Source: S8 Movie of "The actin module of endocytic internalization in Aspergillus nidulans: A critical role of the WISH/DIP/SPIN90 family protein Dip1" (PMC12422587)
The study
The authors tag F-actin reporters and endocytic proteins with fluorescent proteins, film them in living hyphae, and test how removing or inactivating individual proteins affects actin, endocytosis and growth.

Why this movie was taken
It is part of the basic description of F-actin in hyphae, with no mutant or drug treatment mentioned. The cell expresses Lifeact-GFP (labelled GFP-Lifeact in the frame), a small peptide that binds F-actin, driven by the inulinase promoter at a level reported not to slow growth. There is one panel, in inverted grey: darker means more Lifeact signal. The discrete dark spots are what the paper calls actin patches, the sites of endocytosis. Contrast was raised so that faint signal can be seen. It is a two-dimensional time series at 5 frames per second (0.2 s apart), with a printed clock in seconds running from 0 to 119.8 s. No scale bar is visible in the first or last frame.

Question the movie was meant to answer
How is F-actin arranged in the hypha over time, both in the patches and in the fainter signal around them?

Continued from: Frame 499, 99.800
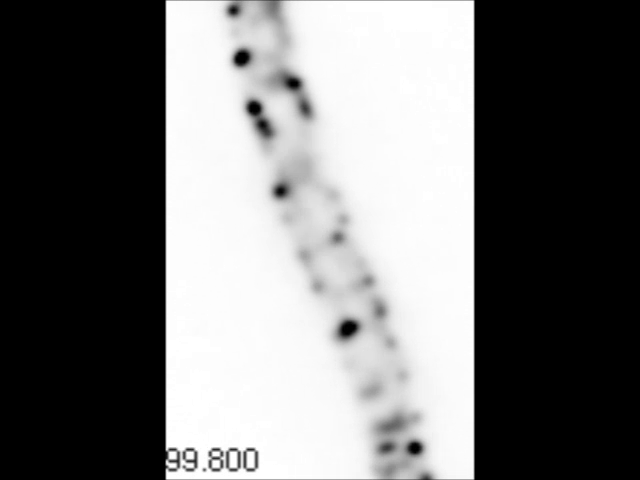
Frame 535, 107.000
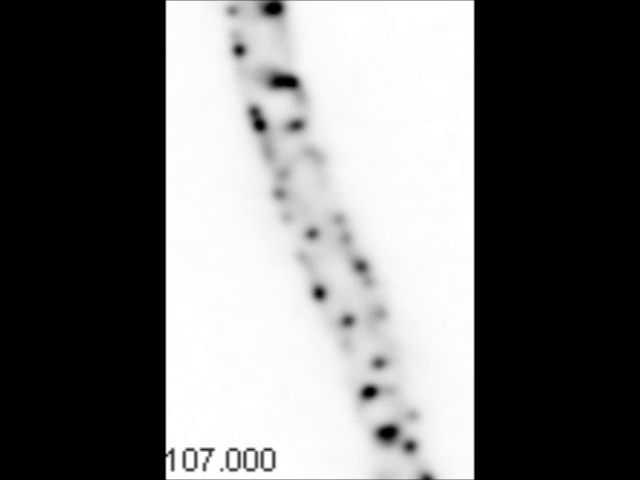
The hypha's strongest patch lets go of its place at about 100 s: within 0.4 s it shifts along the flank, then stays mobile and shrinks through 107.0 s, so a long stationary phase again ends in abrupt movement. Beside it, one of the two transverse bars gathers Lifeact signal by 103.4 s and is a compact patch at 107.0 s, while the other fades. A shorter smear nearby concentrates more gradually over about 6 s. This favours immature or unresolved cortical sites over the short cables I also considered for the bars, although focus may sharpen them.

The largest remaining patch holds until about 103.4 s, then loses most of its F-actin by 107.0 s as the next site along that flank fills steadily. In a close pair farther along, the dominant signal passes from one member to its neighbour by 102.2 s, again fitting independent site clocks. Two patches also emerge away from the edges, probably on the upper or lower cortex.

Opposite that pair, a patch extends into a dense transverse bar. A curved strand joins it to a new compact spot by 105.8 s, plausibly a cable linking two sites or a row of blurred patches.

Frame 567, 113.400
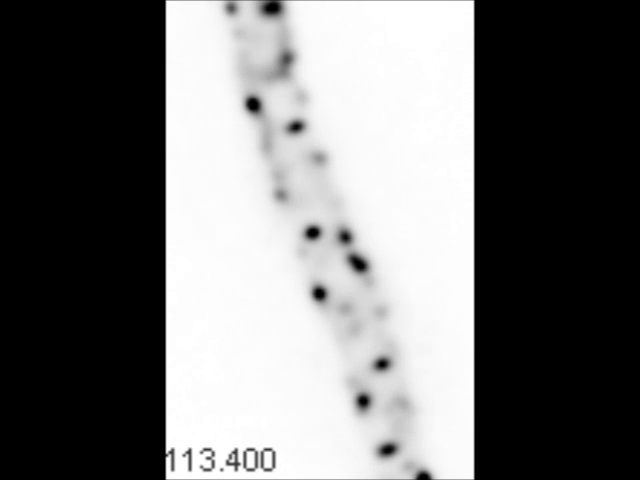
The hypha now strips a dense actin bar down to a thin arc. The bar opposite the close pair loses Lifeact signal steadily until 110.2 s, yet the curved strand at its end stays recognisable until about 112.4 s, while the compact site near its far end gains F-actin until 111.2 s and then holds. A strand outlasting the bar favours a cable over a patch tail, with the bar probably made of short-lived endocytic actin laid over it. By 113.4 s the arc has given way to a flank spot and a faint transverse band.

In the close pair, the two members run together into one elongated signal by 109.8 s, which is a single dense patch near the first member's place by 111 s. Lateral movement of the second member fits, though its disassembly as the first recovers would look similar. A lengthwise strand beside them persists. A fainter arc farther along disperses by 110.2 s, leaving a weak spot at its flank end.

Several other sites assemble over 2–4 s. The large patch drifts along the hypha, overlaps its small neighbour by 109.2 s, then shrinks, consistent with convergence followed by net disassembly.

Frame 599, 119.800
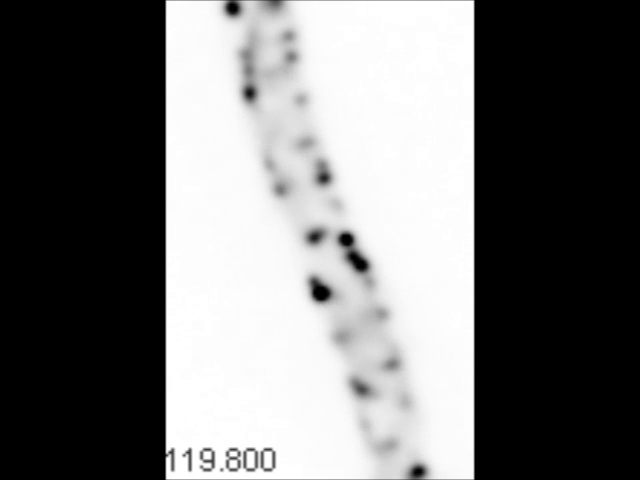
The hypha ends the recording with its endocytic sites still out of step. On one flank, a strong patch drifts along the hypha for several seconds while losing Lifeact signal and is a faint smear by 119.8 s, which suggests an actin-coated structure disassembling as it moves. Ahead of it, a site appears by about 115 s and gains F-actin steadily, so loss and assembly run side by side.

Opposite, a lengthwise cortical strand between two patches thins gradually over about 4 s, without the sharp peak typical of patches here. This favours a cable, although a spot left along its path could be a patch. Farther along, one dense patch resolves into two lobes, and another enlarges and gains a small side spot, again indicating clustered sites.

The transverse band breaks into beaded spots along both flanks, so part of it was probably unresolved patches. Overall, the fainter actin appears mixed: short-lived cables, immature or out-of-focus patches, and haze.

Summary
This hypha keeps many endocytic sites running in parallel along its cortex. In fungi generally, branched F-actin polymerises at each site, drives the membrane inward against turgor, then disassembles, while formin-built cables serve as transport tracks. Over 119.8 s the hypha neither runs out of patches nor synchronises them, so local assembly and loss roughly balance. Sites typically take 3–7 s to gain most of their Lifeact signal. In 40 patches that could be followed from rise to fall, the signal stayed above half its maximum for about 15 s (range roughly 6–29 s), similar to the roughly 20 s reported for fission yeast patches (PMC6977972). Crowding makes individual values approximate. Many patches stay in place and then end by becoming mobile: a strong one slides away after 37.2 s, another shifts abruptly at 100 s, and one drifts as it fades at 115–119 s. Others fade in place (95–100 s). Leaving does not mean immediate coat loss: the patch that moved off by 53.6 s dims by 55.4 s, yet a strong signal is back beside its former partner at 57.0 s. Focus changes could mimic some of these events, and the raised contrast clips the strongest patches, hiding changes during their plateaus.

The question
The movie answers this partly. The patch arrangement is clear: F-actin is concentrated in discrete cortical patches on both flanks (0, 29.2, 53.6 and 119.8 s), with out-of-phase turnover and no fixed spacing that I could recognise. The fainter signal is not uniform haze; it includes lengthwise strands and oblique or transverse arcs that remodel within seconds. Cables are best supported by the arc at 39.4–42.0 s, the oblique strand from 81.4 to 86.6 s and the strand outlasting a bar until about 112.4 s. Other arcs are briefer, such as the one at 20.2 s that follows a mobile spot drawing out into a streak. The thick bar at 86.6 s separates into two spots by 88.8 s, so some apparent filaments are probably unresolved patches. One focal plane cannot separate cables, blurred patches and unbound Lifeact completely. High Lifeact levels slow cables in this species (PMC4860496), so strand lifetimes need care even at the low level used here.

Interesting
1. Patches often stay still for seconds to tens of seconds, then wander along the cortex and can dim and brighten again (37–46 s, 53–59 s). This could mark vesicle release, with the coated vesicle moving while it still carries F-actin. Moderately sure of the motion, unsure that it marks scission. Test: image a membrane-bound coat protein such as SlaB with Lifeact in fast volumes, and ask whether the coat is lost when movement starts.

2. Within rows of weak sites, some strengthen while others fade (42.0–46.4 s, 94.2–97.6 s). This could reflect a checkpoint before full actin assembly, or competition for limited actin or Arp2/3. Moderately sure of the pattern, unsure of the cause, since defocus or movement could also remove sites. Test: track coat and cargo alongside Lifeact in fast volumes, then partially inhibit Arp2/3.

3. Strands sometimes end at patches that strengthen (82–86.6 s) or link sites on opposite flanks (105.8–112.4 s). Cables might guide patches or exchange actin with them, although chance overlap is possible. Low confidence from this movie alone; a companion recording of the same reporter shows patches strung along a much stronger lengthwise cable. Test: co-image an Arp2/3 or fimbrin marker to identify patches, and measure strands and patch assembly after acute formin inactivation.

